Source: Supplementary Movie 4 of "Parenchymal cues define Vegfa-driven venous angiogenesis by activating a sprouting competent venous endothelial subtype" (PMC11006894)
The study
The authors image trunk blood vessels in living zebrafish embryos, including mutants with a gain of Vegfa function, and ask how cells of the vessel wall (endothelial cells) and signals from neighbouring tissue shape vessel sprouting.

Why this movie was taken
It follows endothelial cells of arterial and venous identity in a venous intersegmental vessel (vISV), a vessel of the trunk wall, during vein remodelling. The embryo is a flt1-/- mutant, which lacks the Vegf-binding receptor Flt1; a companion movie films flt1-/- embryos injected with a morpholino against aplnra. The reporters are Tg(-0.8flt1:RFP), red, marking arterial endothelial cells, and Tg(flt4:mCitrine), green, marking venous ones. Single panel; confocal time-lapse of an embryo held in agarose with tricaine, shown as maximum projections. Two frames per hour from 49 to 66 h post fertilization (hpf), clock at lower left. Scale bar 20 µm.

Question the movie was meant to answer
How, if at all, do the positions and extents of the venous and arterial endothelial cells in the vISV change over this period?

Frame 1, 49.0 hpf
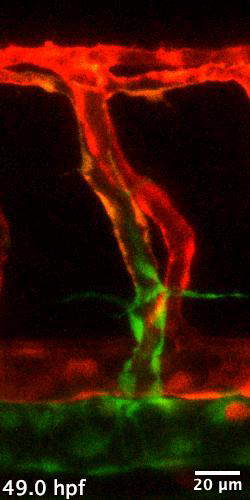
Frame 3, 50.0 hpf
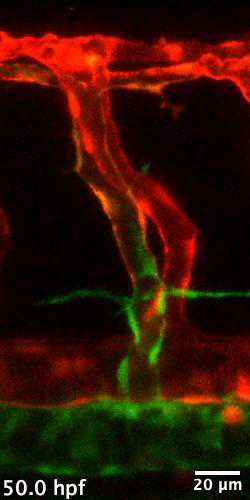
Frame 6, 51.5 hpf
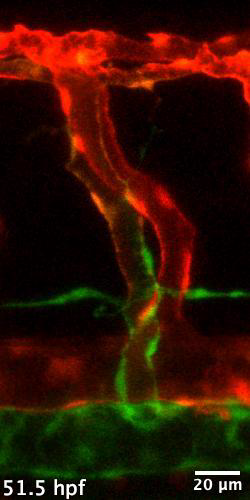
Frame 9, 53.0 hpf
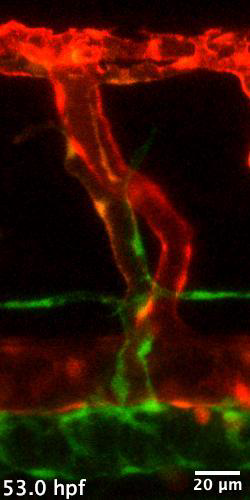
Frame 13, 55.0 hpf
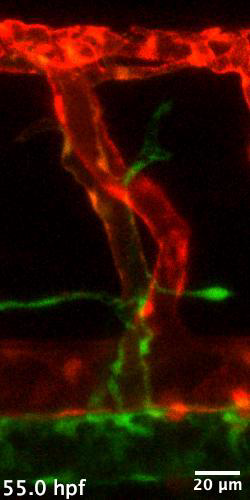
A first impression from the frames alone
A venous cell appears to travel through mixed-reporter wall into a process that was there hours earlier. Frames: a faint mCitrine-only tip is outside the wall by frames 2-5 and lengthens while staying weak. The leading mCitrine-strong body climbs below it, loses its compact form by frame 12, and the sprout base brightens strongly in frames 12-14. The sprout carries almost no RFP although the wall at its root is mixed. Inference: the faint process may have been the leading edge of this same venous cell from the start, threaded through the mixed stretch, with the cell body following later. Alternatively, a weak pioneer process from one cell was joined by a second cell. Either way, dorsal venous displacement would be feeding a sprout and removing a cell from the vein wall. Published flt1 mutant work describes nuclei moving toward sprouts; the link with vein remodelling is the unusual part.

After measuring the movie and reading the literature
Vein cell enters a sprout begun before it
In one blood vessel of one zebrafish flt1 mutant, a thin process stuck out of a vein about five hours before a vein cell, whose body began about 40 micrometres below, climbed past wall cells carrying the arterial marker and moved into it; whether the process belonged to that cell from the start is untested.

As a trunk vessel becomes a vein, venous cells climb from the cardinal vein and displace artery-derived cells. In flt1 mutants such veins also sprout at spinal-cord level. The question was whether a venous cell enters a sprout that was already there. The decisive test, photoconverting the climbing cell, cannot be run here, and everything below rests on one vessel.

Seen: the process is absent in frame 1 and present from frame 2 (49.5 hpf), reaching about 27-33 µm by frames 6-11. The mCitrine-strong body centre is then far below, 39.5 µm from the root at frame 3 and 21.1 µm at frame 11. It crosses the root between frames 12 and 13 and lies in the sprout at frame 14. The mCitrine-only front of that patch was nearer, 18-22 µm from the root. Wall green falls as sprout green rises, the sum being conserved to about 15%, and the cardinal vein stays steady. A cell moved; a reporter did not simply switch on.

Untested: whether the process was this cell's own leading edge. From frame 4 its red/green ratio (0.17-0.66) resembles the body's and not the mixed wall's at the root (1.8-3.7), and no other mCitrine-only patch lies within 20 µm of the root. Against this, the unmasked ratio in frames 2-3 is 2.0-2.8 and no link is detectable in frame 3; parts of the process almost vanish in frames 6-8. In Movie 3 the nucleus beside a sprout leaves and another enters from below. I give the same-cell reading about even odds.

The full event repeats in 0 of 4 other movies and partly in 1 of 4. It was not seen in the aplnra-morpholino vessel or the wild-type vessel; one vessel each shows no gene effect.

The source paper holds half of this. Supplementary Fig. 9n marks what appears to be the same cell, low in the wall at 48 and 52 hpf and in the sprout from 56 hpf, and states that only venous cells form tertiary sprouts. Supplementary Figs 1 and 3 show later sprouts and a scheme in which the cell starts at the sprout site. The order process-then-body was not found there. The nearest paper, the 2017 flt1 study, reports nuclei moving toward sprout points and lying under 5 µm away in over 80% of initiations. What is left as new is one vessel with a distant body at sprout onset. A lymphatic identity for the cell is not excluded. I score it as a real new case of known behaviour.

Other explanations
1. Pioneer process of another mCitrine-only cell, joined or replaced by the climber. For: Movie 3 change of nucleus; weak link early. Against: no separate mCitrine-only patch near the root and no second compact body clearly seen in the sprout later. 0.22.
2. Pioneer process of the mixed cell at the root. For: nearest cell; unmasked R/G of 2.0-2.8 in frames 2-3. Against: 0.17-0.66 in frames 4-11. 0.15.
3. Lymphatic precursor or other flt4-positive cell tracking the vessel. For: starts beside green myoseptal cells; lymphatic cells leave the myoseptum dorsally in this period. Against: lies in the vISV wall line, sprout rooted there and later double-outlined; authors call it venous. 0.1; concerns identity, overlaps the others.
4. Brightening in place or focus change. Against: signal handover and steady PCV; the 15% wobble in the sum is not explained. 0.02.

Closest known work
Nearest: PMC5234075 (opened), flt1 mutants: nuclei migrate actively toward future sprout initiation points; in over 80% of initiations the nucleus is under 5 µm away; up to 1 µm/min; filopodia 1-20 µm. Same: mutant, veins, approach to a sprout point. Left as new: one vessel where the body centre is about 40 µm away when the process appears and enters later, with arterial-venous reporters. The measures are not identical (cell body here, nucleus there).
PMC6294260 (opened): venous cells climb and displace arterial cells in vISVs; sprout entry not in passages read.
PMC5123865 (opened): venous over-sprouting in sflt1 mutants; order not in passages read.
PMC9042226 (opened): lymphatic exit from the myoseptum; bears on rival 3.
PMC4275597 (abstract only): vein-derived tip cells form arteries.

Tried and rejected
Brightening in place: rejected by handover. Bleed-through (about 6%) and saturation: too small. Drift: under 2 px. Mixed root cell as owner: disfavoured from frame 4, not excluded at frames 2-3 once the mask is removed. Least-cost path: not proof of one membrane; the very faint stretch in a check lies in the process outside the wall, not between body and root, as re-measured in a check. Movie 3 as a full repeat: not accepted.

